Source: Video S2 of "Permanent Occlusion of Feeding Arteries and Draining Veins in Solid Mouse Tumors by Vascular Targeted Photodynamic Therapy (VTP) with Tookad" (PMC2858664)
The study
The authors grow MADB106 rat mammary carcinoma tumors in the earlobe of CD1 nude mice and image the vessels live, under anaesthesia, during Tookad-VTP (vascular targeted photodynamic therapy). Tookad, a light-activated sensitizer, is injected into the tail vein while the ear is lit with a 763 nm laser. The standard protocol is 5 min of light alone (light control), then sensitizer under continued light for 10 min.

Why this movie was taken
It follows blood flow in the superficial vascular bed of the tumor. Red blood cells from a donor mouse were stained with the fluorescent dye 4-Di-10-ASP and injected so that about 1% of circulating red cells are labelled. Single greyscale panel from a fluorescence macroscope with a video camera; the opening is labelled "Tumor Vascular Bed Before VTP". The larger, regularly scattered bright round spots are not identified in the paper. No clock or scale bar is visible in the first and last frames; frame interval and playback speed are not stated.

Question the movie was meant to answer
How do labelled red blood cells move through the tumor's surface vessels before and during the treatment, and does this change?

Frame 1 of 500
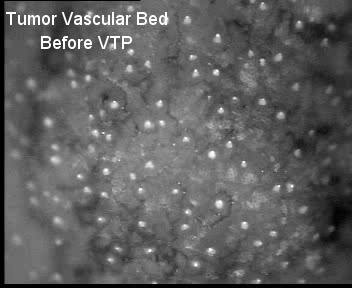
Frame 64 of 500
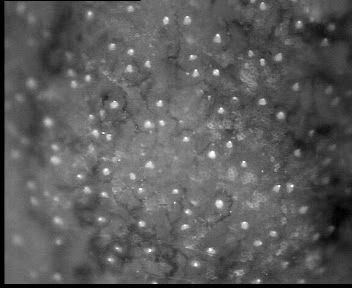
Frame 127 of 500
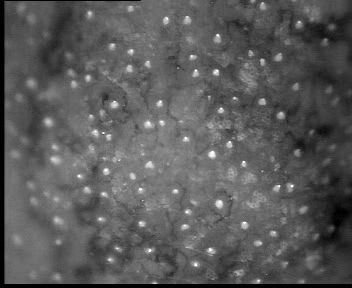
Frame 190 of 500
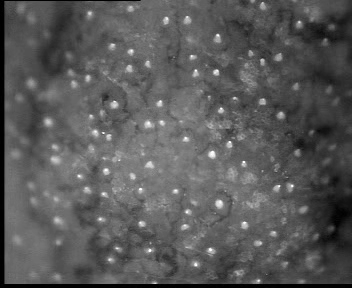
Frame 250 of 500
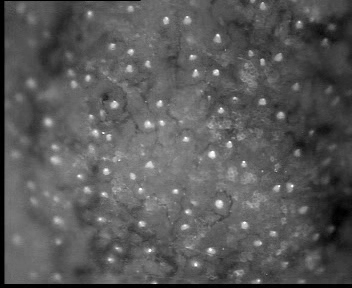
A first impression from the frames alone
The post-treatment crowding of labelled cells may be partly a detection effect, and it is uneven between vessels. Many fine points line the upper vertical and lower branches after treatment, while the curved vessel stays dark but shows no clear increase. With about 1% of red cells labelled, dense strings of points need explaining. Stopped cells put all their light on a few pixels and moving cells are smeared, so arrest alone could reveal more cells without any accumulation. The darker background would add to this. Alternatives are real packing, or selective trapping of the dyed donor cells, which could be more sensitive to light than host cells. The uneven increase argues against brightness as the only cause.

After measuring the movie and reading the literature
More stopped cells seen, but not from blur
After light treatment stopped the flow in one tumor, a point detector found about twice as many glowing points along 12 traced surface vessels (17 before, 32 after), and motion blur of the cells that could be tracked does not explain it, but better visibility may explain part or all of it.

What could not be tested comes first. There is one animal, one clip before and one after, no drug-free stoppage, no second label, and no frames between. The cause of any increase is therefore open.

Before treatment, labelled red cells creep through the tumor's surface capillaries. Kymographs show single cells passing, and 159 tracks have a median speed of 0.39 pixels per frame and a maximum of 1. After treatment, moving spots fall to the noise level. The authors report this arrest.

The first reader asked whether the strings of points seen afterwards are new cells or old cells made visible by stopping. The blur version fails for every cell that could be tracked. Movement below a pixel per frame costs a few percent of peak brightness, and faster cells are no dimmer (rho 0.01, 133 tracks). Cells faster than four pixels per frame could not be linked.

More points are detected after treatment. One detector along 12 vessels finds 17.1 per frame before and 32.5 after, rising in 11 of 12. Several measurements weaken the step from more points to more cells. Paths beside the vessels also rise, one of them proportionally more than the vessels. Detections away from the network rise 1.65-fold. Background-subtracted moving cells number 18.1, at most 28, against 28 static points on the same vessels. Summed light on the network does not rise (8069 or 6534 before, 5924 after). These last two comparisons favour the before clip, which had its background removed. In the other direction, a top-hat light measure applied equally to both clips rises about threefold on vessels over off-vessel tissue, and simulated simple arrest predicts 17 detections where 54 are seen, though that simulation is biased towards a rise. I infer a true increase between none and twofold.

The unevenness is not established. The curved vessel rises from 4.15 to 6.62 in one detector and barely in another (3.66 to 4.26); it was already the busiest. Across vessels, counts fit prior occupancy (p=0.95), but with one to four points each that test is weak.

Stopped, congested vessels are ordinary here: the paper's 24 h histology shows congestion, and red cell agglutination after BPD photodynamic treatment is published. What is left is a before/after count, whose meaning a mechanical-occlusion control would settle.

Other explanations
1. Motion smear as the cause (the first reader's main mechanism): about 5%. Against: sub-pixel speeds and no speed-brightness relation. Remaining gap: cells faster than 4 px/frame could not be linked; the excess of time-averaged over aperture light (8069 against 6534) leaves little room for them.
2. Visibility only, from darker field, focus or video compression: about 40%. For: 45% of moving cells found after background subtraction pass the raw-frame test; off-network and displaced-path counts rise; network light is not increased. Against: fixed spots are not sharper after treatment (width 3.00 to 3.15) and fine-texture gain is 0.66-0.74, near the spot gain of 0.65; absolute rise is larger on vessels than beside them.
3. Some points are plasma gaps between clumped dark red cells: about 10%, may coexist. For: beaded look of the curved vessel, its points dimmer (13.5) than its moving cells (21.5). Not tested.
4. Selective trapping of dyed donor cells: untestable here, no host-cell label. Precedent: oxidatively stressed labelled red cells stall in brain capillaries.

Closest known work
Nearest: PMC2362794 (opened), BPD photodynamic therapy with intravital stasis in tumor microvessels and red cell agglutination in histology of treated muscle; differs in drug and host, and no labelled red cells counted. PMC2858664 (source, opened): same movie, reports arrest, no counts found. PMC10647121 (passages read): oxidatively stressed labelled red cells stall in mouse brain capillaries. PMC7019176 (passages read): stasis by dextran after nanobody photodynamic therapy. PMC7116708 (passages read): review of stasis and thrombus. Left as new: only a before/after count of labelled cells in the same vessels; none was found in the six searches made.

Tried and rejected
First 2D detector at low thresholds was swamped by texture; later counts use higher thresholds, background subtraction and an along-vessel detector with displaced-path controls. Translation alone did not align the clips. Smear rejected for tracked cells. The argument that an uneven increase rules out brightness is rejected: per-vessel counts are too small to show unevenness. Residual post-treatment motion rejected. S3 judged uninformative. A sharper focus after treatment was looked for in fixed-spot width and not found.

